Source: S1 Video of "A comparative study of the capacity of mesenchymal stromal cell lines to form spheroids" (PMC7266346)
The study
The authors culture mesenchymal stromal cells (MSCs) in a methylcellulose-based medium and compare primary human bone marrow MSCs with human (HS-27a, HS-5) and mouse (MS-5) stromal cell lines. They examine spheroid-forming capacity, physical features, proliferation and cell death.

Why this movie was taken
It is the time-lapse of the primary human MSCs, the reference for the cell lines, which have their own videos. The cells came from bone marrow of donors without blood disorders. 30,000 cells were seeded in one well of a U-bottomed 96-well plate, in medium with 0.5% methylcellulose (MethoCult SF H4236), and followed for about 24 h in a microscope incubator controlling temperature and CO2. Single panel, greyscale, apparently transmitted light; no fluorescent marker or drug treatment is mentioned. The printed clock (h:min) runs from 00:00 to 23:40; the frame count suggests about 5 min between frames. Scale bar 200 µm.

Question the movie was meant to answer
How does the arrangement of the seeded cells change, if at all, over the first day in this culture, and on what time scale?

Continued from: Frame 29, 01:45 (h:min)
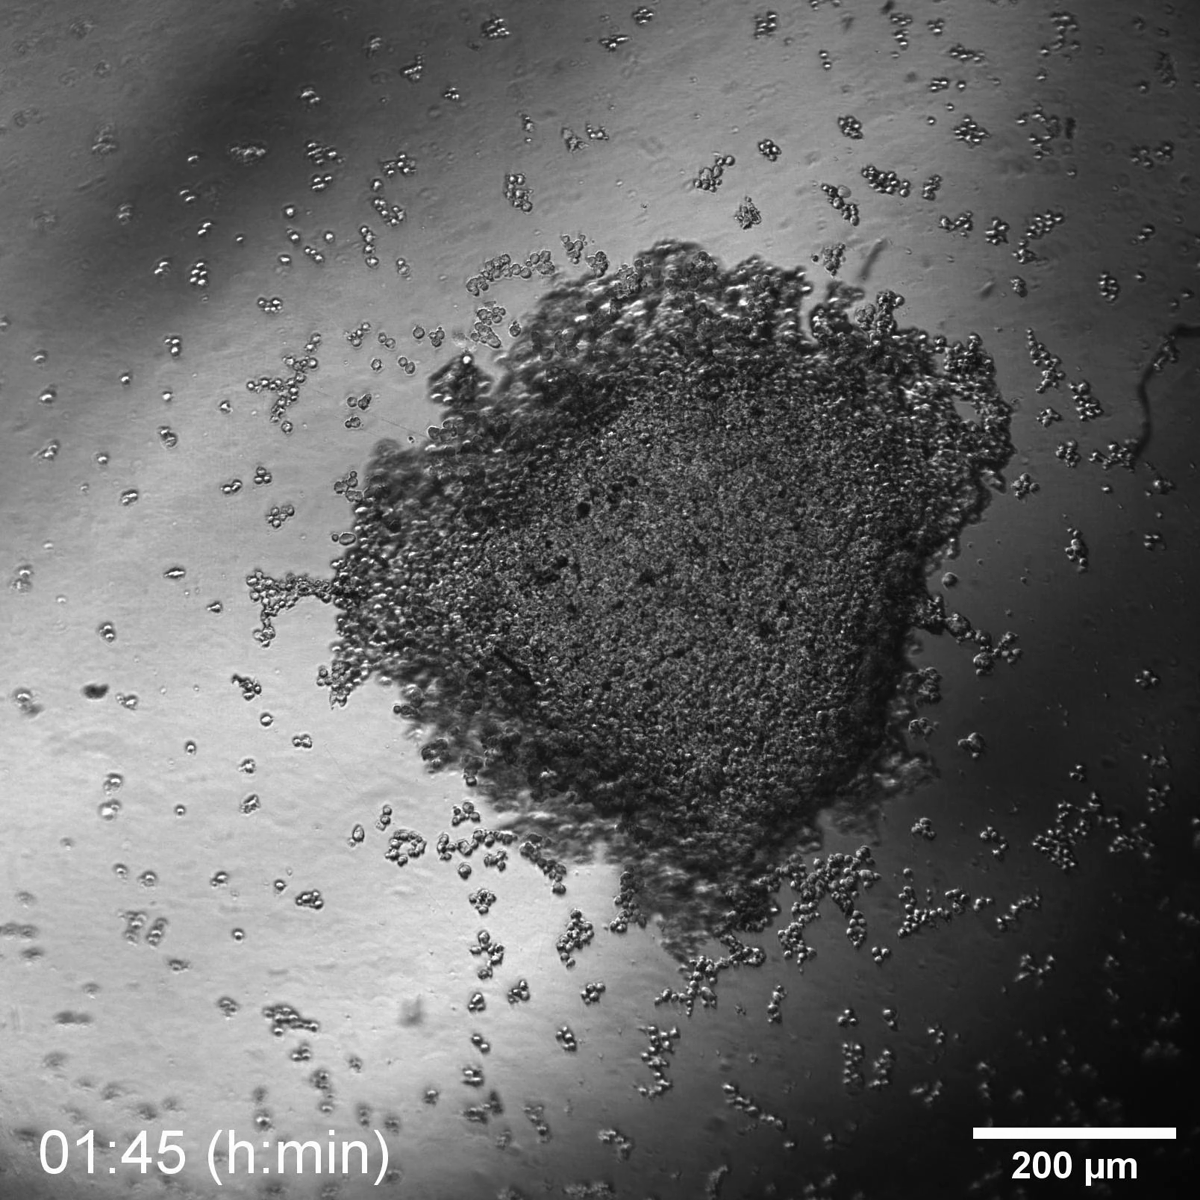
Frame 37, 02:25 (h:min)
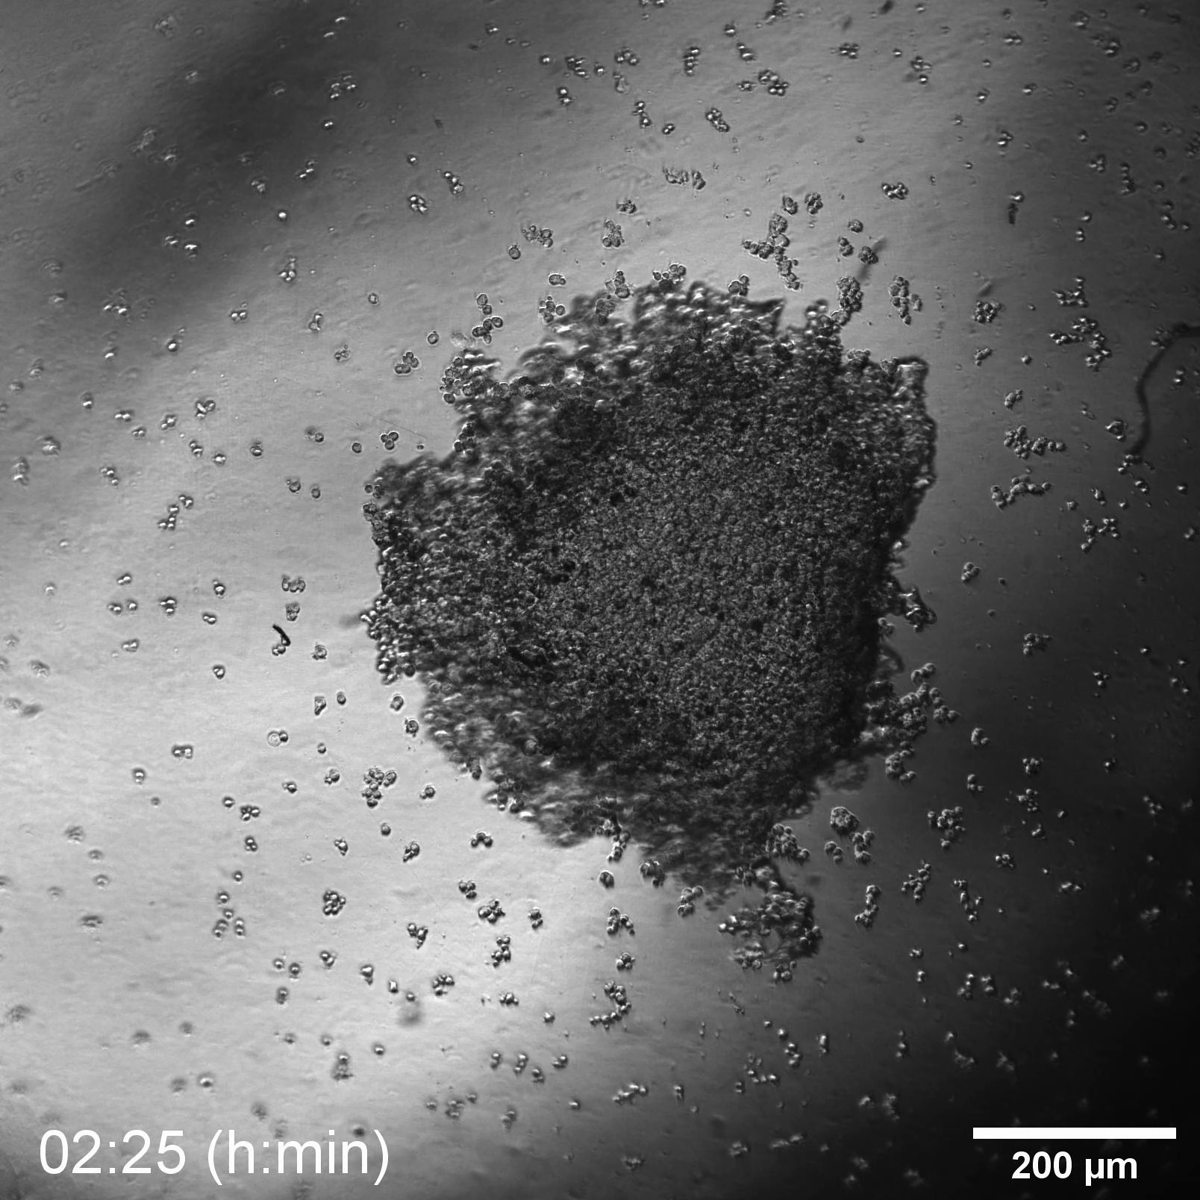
The MSC sheet is still contracting into a thicker aggregate, but more slowly, as if packed cells now resist. It shrinks from about 0.7 to 0.55–0.6 mm across in 40 minutes. The right margin moves in by roughly 75 µm (about 2 µm/min), but the top and left by only 35–40 µm (about 1 µm/min). Dark clumps in the interior draw about 12% closer together, in proportion to the whole, so compaction is spread through the tissue rather than confined to the rim. Interior shortening falls from about 0.5% to 0.2% per minute over this interval. The middle darkens against an unchanged background, suggesting more cell layers.

Small gaps along the right rim have closed and that border looks straighter, probably because tension is shortening it. The branched chain on the left was taken into the margin within about 20 minutes, and rafts below merged into a lobe hanging from the lower tip by a narrow neck. Gravity still supplies cells and contacts retain them, so growth by capture accompanies contraction. Rim cells remain round and the outline irregular: this is a cohesive aggregate, not yet a compact spheroid.

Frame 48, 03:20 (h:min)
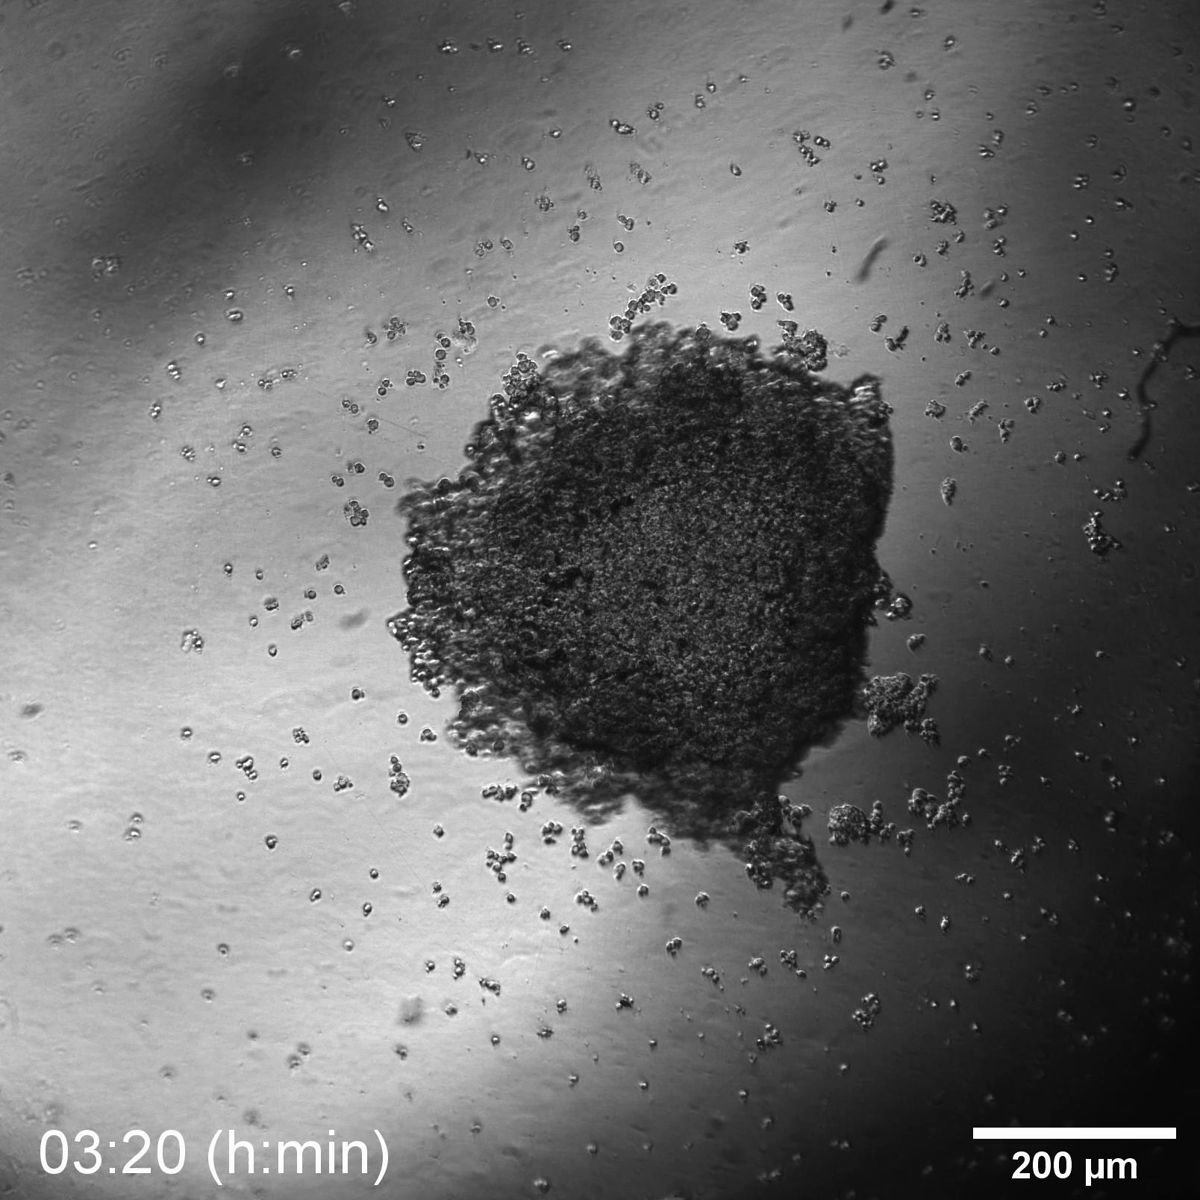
The MSC aggregate keeps contracting, but slowly: it goes from about 0.55–0.6 to 0.5 mm across in 55 minutes. Its margins now advance at roughly 0.4–0.9 µm/min, slowest on the left, without any sudden fold. Dark clumps inside draw about 10% closer, again in proportion to the whole, so the tissue shortens evenly at about 0.2% per minute. This suggests that actomyosin tension, the likely driver, is working against increasingly packed, stiffening tissue. The darker peripheral belt broadens inward and the central patch of distinguishable cells shrinks, so layers are probably still stacking from the rim.

The lower lobe has been drawn up about 60 µm, its neck shortened and its tip narrowed, showing that its contacts hold under load. Outside, rafts along the lower right have gathered into denser clumps while moving little toward the main body, so local cohesion does not depend on the large aggregate. Loose cells still drift inward. The right border is smoother, but elsewhere rounded cells protrude and corners persist, so compaction remains incomplete.

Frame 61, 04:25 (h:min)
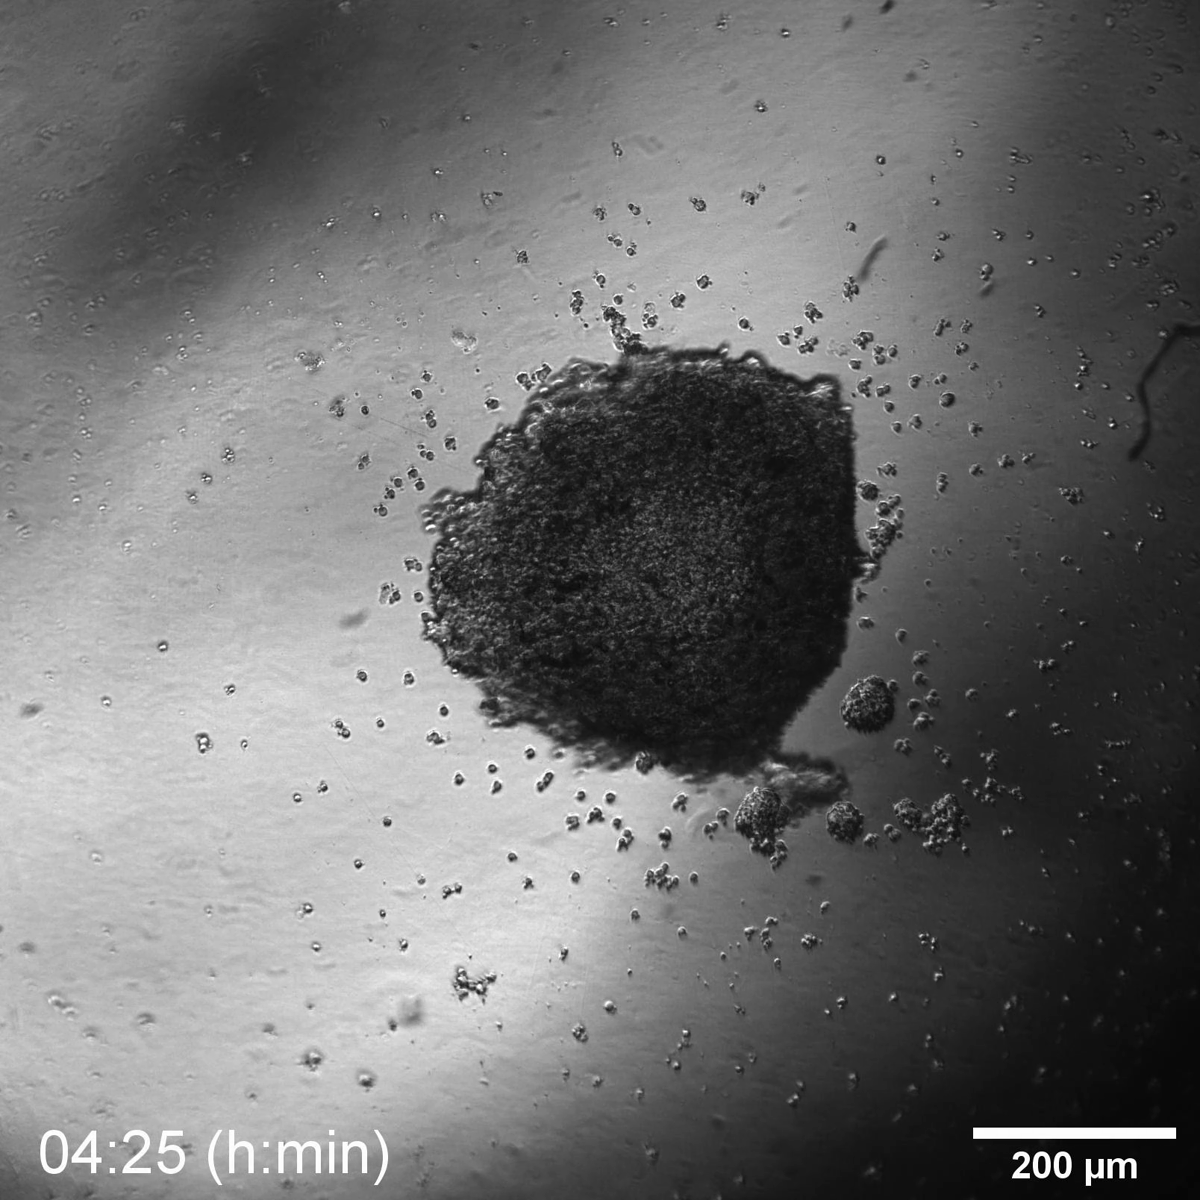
The MSCs now show intrinsic compaction most clearly in the small satellites. The irregular raft beside the lower-right margin pulled into a round clump about 55 µm across, mostly within 20 minutes, and smaller clumps nearby also rounded up. Gravity can gather cells downslope but should not make such compact balls, so adhesion plus cortical actomyosin tension, acting like a surface tension, is the better explanation. Small groups probably round sooner because their cells have less distance to rearrange.

The main aggregate follows more slowly, from about 0.5 to 0.43 mm across in 65 minutes. Most margins advance at roughly 0.4–0.6 µm/min and the lower one at about 0.9, so the slowdown is levelling off. Its outline is more compact, corners are blunter, and the paler central patch has shrunk and darkened as tissue thickens.

The lower lobe has swung sideways and lies blurred, probably raised, beside a sharply focused rounded clump. Loose cells and clusters still slide in, now mostly at 2–4 µm/min. Rounded cells and a straight right border remain, so compaction is unfinished.

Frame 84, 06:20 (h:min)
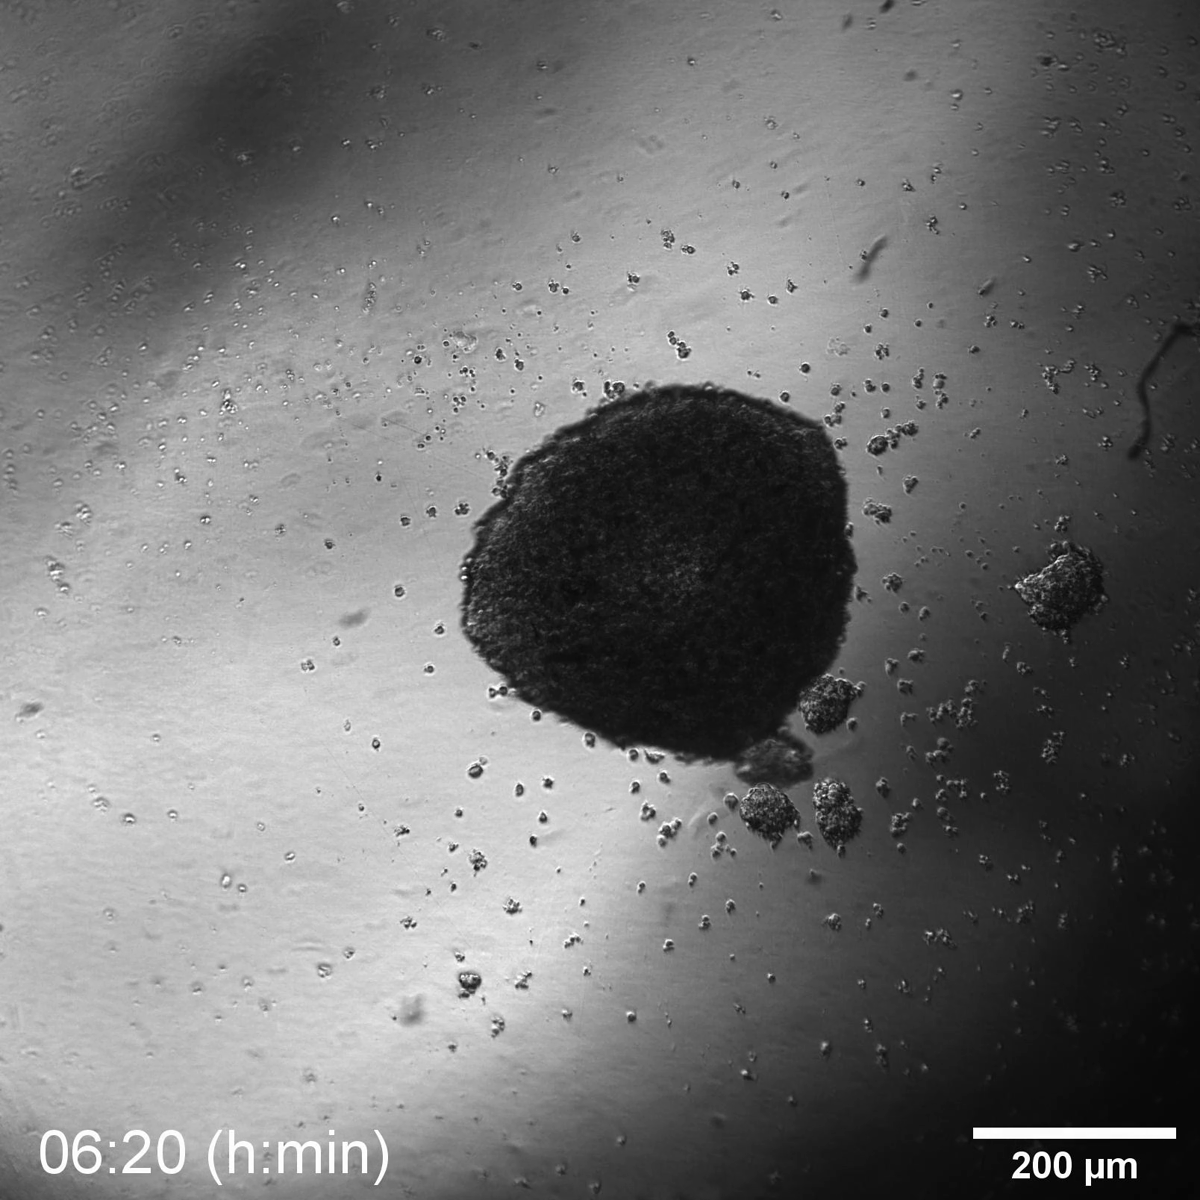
The MSC aggregate is now compacting at its surface as well as contracting, so it starts to behave like a cohesive tissue. It shrinks from about 0.43 to 0.38 mm across in 115 minutes. The left and top margins advance at only about 0.3 µm/min, and the right barely moves, so contraction is still slowing. Protruding round cells on the left have been drawn into a smoother border, and the paler centre has nearly vanished, consistent with thicker, denser tissue. Cadherin adhesion plus cortical actomyosin tension probably drives this smoothing.

The satellites coalesce too: the lower-right raft rounded up and joined a neighbouring clump, and the pair is blending into one body, with a waist still marking its two lobes, as expected if cells rearrange under tissue surface tension. The lower lobe has become shorter and rounder, and the clump above it has reached the main margin, although contact does not yet prove fusion. A new clump, about 85 µm wide, appeared at 05:20, then stayed put, so it probably sank from above. Delivery continues, but the aggregate remains rounded-polygonal.

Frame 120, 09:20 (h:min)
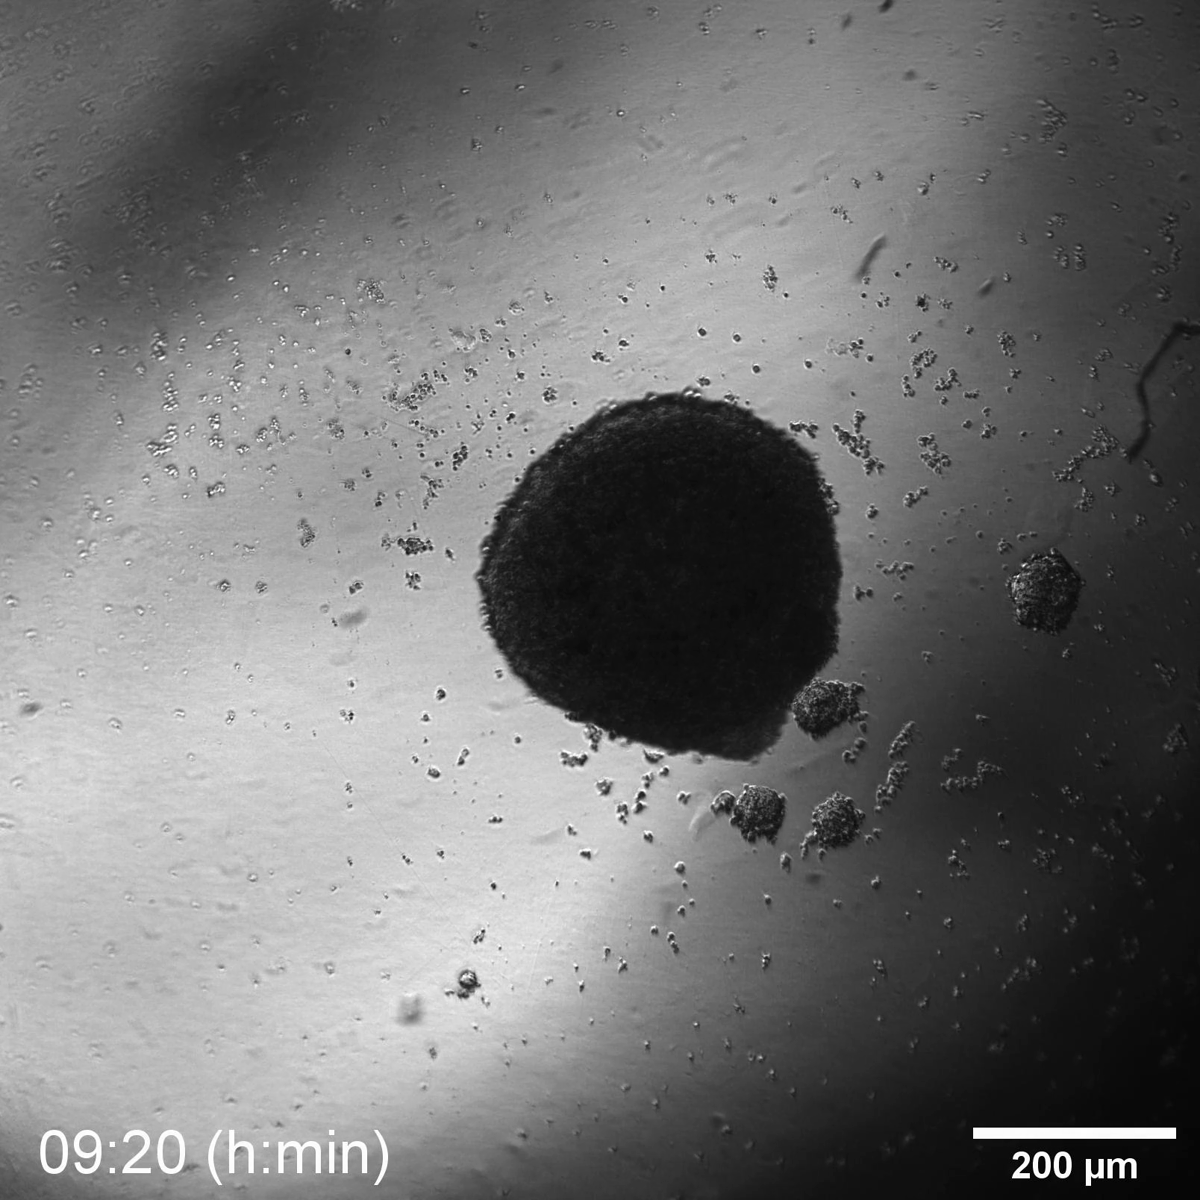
The MSC aggregate is now fusing with attached tissue while its own contraction slows. The lower lobe's neck broadened into a cone, and the lobe then sank into the main mass, leaving only a low, slightly paler corner. Two cohesive tissues under surface tension would do this as cells rearrange across their contact, probably through cadherin remodelling and actomyosin tension. The main body narrows only from about 0.38 to 0.36 mm in three hours, its left and right edges each moving roughly 0.1 µm/min. Its paler centre has gone, consistent with further thickening.

A second clump, about 65–70 µm across, appeared below the far-right satellite at 08:20, probably sinking from above. Between 08:30 and 08:35 it slid about 120 µm downslope, far faster than single cells, and by 08:40 it already partly overlapped the main margin. Its protruding part lost its outline by about 09:20. It may be fusing, or may have slipped beneath the overhanging edge. The clump beside the corner, by contrast, keeps a distinct boundary after hours next to the margin. The far-right satellite rounds and tightens from about 85 to 70 µm without moving in, so it is probably held by the floor. Loose cells gather into small, irregular clusters, so recruitment continues.

